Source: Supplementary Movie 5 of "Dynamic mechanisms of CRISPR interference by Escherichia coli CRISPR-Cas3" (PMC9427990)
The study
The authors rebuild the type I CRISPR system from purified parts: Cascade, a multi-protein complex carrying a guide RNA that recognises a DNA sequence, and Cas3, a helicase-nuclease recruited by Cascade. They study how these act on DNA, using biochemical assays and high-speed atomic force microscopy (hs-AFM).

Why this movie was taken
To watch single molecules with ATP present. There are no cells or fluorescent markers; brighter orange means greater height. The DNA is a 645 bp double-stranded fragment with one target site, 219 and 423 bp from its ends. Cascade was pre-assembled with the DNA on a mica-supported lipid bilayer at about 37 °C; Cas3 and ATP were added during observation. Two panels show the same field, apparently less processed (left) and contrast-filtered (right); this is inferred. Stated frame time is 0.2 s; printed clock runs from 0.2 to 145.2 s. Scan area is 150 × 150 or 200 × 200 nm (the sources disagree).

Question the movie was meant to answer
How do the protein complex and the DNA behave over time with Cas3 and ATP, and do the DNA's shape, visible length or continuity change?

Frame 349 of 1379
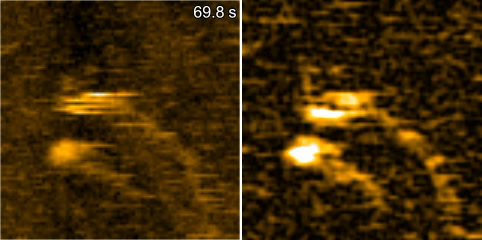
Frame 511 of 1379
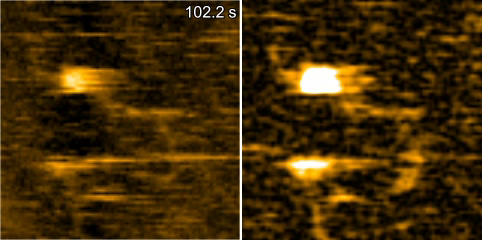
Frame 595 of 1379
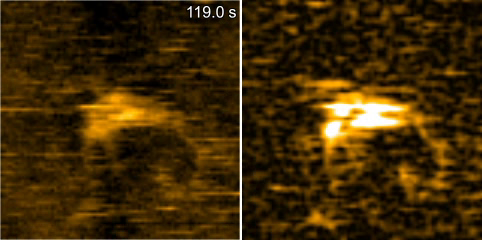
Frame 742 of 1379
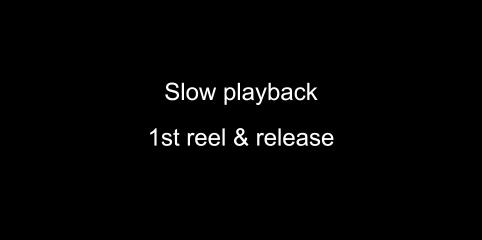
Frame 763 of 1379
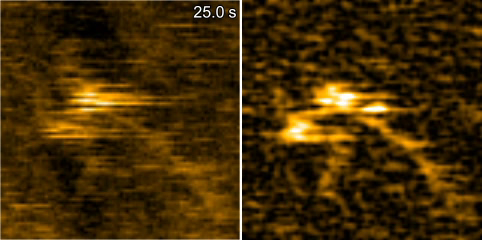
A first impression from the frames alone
A closed ridge beside the protein cluster at about 126.2 s may be a resolved DNA loop, the structure reeling predicts. Seen: in the filtered panel at 126.2 s, a thin ridge leaves the upper protein streak, arcs outward and returns along the lower body. It encloses an oval of roughly 35-45 nm by 15-20 nm (rough reading, scan size uncertain). The long arm continues faintly beyond it. My earlier notes said no loop was resolved. Established: a Cas3 that pulls DNA while tied to Cascade should extrude a loop or slack at the complex. Inference: this could be reeled DNA held before the collapse at 129.6-130.4 s. Two strands from two touching complexes, or filter ringing between tall streaks, could give the same outline.

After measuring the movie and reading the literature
Apparent DNA loop is probably a processing artefact
An oval outline beside two touching protein complexes looks like a loop of pulled-in DNA, but it was found in one decoded frame of a panel that blends three successive scans, is not resolved in the less processed panel, and appears while the DNA arm is still about full length, so it is not good evidence of a reeled loop.

If Cas3 pulls DNA while fixed to Cascade, the pulled DNA should gather beside the complex, possibly as a loop. The first reader saw an oval ridge at 126.2 s, before the third collapse. The outline is there; the evidence does not support a reeled loop.

What could not be tested comes first. The scans just before and after, 126.0 and 126.4 s, were not decoded, so I cannot show which scan supplied which edge. Blended composites of left-panel scans made no holes in 641 tries, but the real filtered panel made one in 649 there, so this neither supports nor refutes blending. No ATP-free control was run.

What is seen: in the filtered panel the oval is in 1 of 10 decoded frames from 124.4 to 129.8 s, enclosing about 110-240 nm2. In the less processed panel no threshold isolates it (0 of 10), and its supposed interior is as high as its borders (71 against 64 and 73). Narrow dips of about a scan line remain there. The authors smooth the filtered panel across scans; regression gives about 53% previous scan, 33% displayed, 14% next in five of five segments. Two complexes touch from about 119 s, and both strong-threshold holes among 243 frames fall in that period. A blended, hollowed outline is therefore the best explanation, about 70%, but an inference.

DNA length also argues against reeling. From cluster centre to visible end the arm measures 114 nm at 126.2 s, within 90-114 nm over 124-129 s; the same tracing gives 95 and 42 nm before and during the second reel, one scan each. Measured from the cluster edge, however, the arm is shorter at 125.6-126.8 s (68-76 nm) than at 128.0-129.2 s (86-92 nm), with hand-placed starts. Outline plus outer arm would need 178 nm of a 144 nm side, though some outline is protein.

Other reels do not show it clearly. The second has 0 of 21 scans with a hole; the first has holes at 27.2 and 27.8 s, lying between the two complexes. Viewed frames of Movies 6 and 7 show none; one automatic hit in Movie 7 was not inspected. The search misses faint rings (3 of 61).

A separate open arch at 128.0 s is faintly present in the left panel. Arch plus onward arm is about 145 nm, consistent with unreeled DNA lying over its neighbour and with the authors' 129.8 s drawing.

Verdict: a real outline in a processed panel, probably an artefact as a loop, with cause inferred.

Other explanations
(a) Two real strands, or strands of two molecules, around a gap: about 20%. For: at 27.2-28.4 s the arm, short arm and second complex visibly enclose a polygon, detected at 27.2 and 27.8 s (149 and 377 nm2). Against: no gap resolved in the left panel at 126.2 s.
(b) Reeled long-arm DNA held as a loop: about 5%. For: position; a reel is marked by the authors at 129.6 s, 3.4 s later; right-of-cluster arm is somewhat short at 125.6-126.8 s; the 27.2 s hole falls while the arm is still short in the first reel, though it lies between the two complexes. Against: outline 105 nm plus at least 73 nm of outer arm is 178 nm, above the 144 nm (423 bp x 0.34) available, although part of the outline is protein, so this is not a proof; centre-to-end arm is not shortened; 0 of 21 scans in the second reel (63.2-66.8 s) have a hole and 1 of 52 at 129.6-139.8 s, far from the cluster.
(c) Other or unclear: about 5%.
Separate feature, arch at 128.0 s: unreeled long arm lying over the neighbouring complex, about 60%; short arm folded over or other strand, about 35%; reeling loop, about 5%. Arch plus onward arm traces 145 nm, close to the full 144 nm side (one frame, hand waypoints), and the 129.8 s cartoon draws the long arm leaving in an arch.

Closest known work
PMC9427990 (source, opened): same molecule, reports reeling from loss of visible arm and states looping, with no resolved loop shown in the figures I viewed. PMC3999857 (opened, passages only): anchored Pif1 reels in ssDNA repeatedly and extrudes a loop, inferred from smFRET; same principle, different enzyme and substrate, not imaged. The source cites an smFRET reeling study (ref. 12) and a Cas3 reeling or translocation study (ref. 20); I did not find or open either. No AFM image of a Cas3 loop came up in six searches. What is left as new: nothing biological; only the caution that this filtered panel blends scans, which the authors themselves disclose.

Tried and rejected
Automatic hole count as a reeling test: inserted 40 x 18 nm rings were found in 3 of 61 frames at amplitude 60, 47 of 61 at 90 and 49 of 61 at 120, all at threshold 60. The Movie 6 and 7 search used threshold 75, with no matching positive control. So faint loops are not excluded; and the search also fires on ordinary polygons. Synthetic blending: 0 of 641 holes, uninformative. Loop-plus-arm conservation over time: not possible, the oval is in one decoded frame and the arm reaches the frame edge. Every-scan tracing: only possible from 129.0 s. ATP-free control: not run.

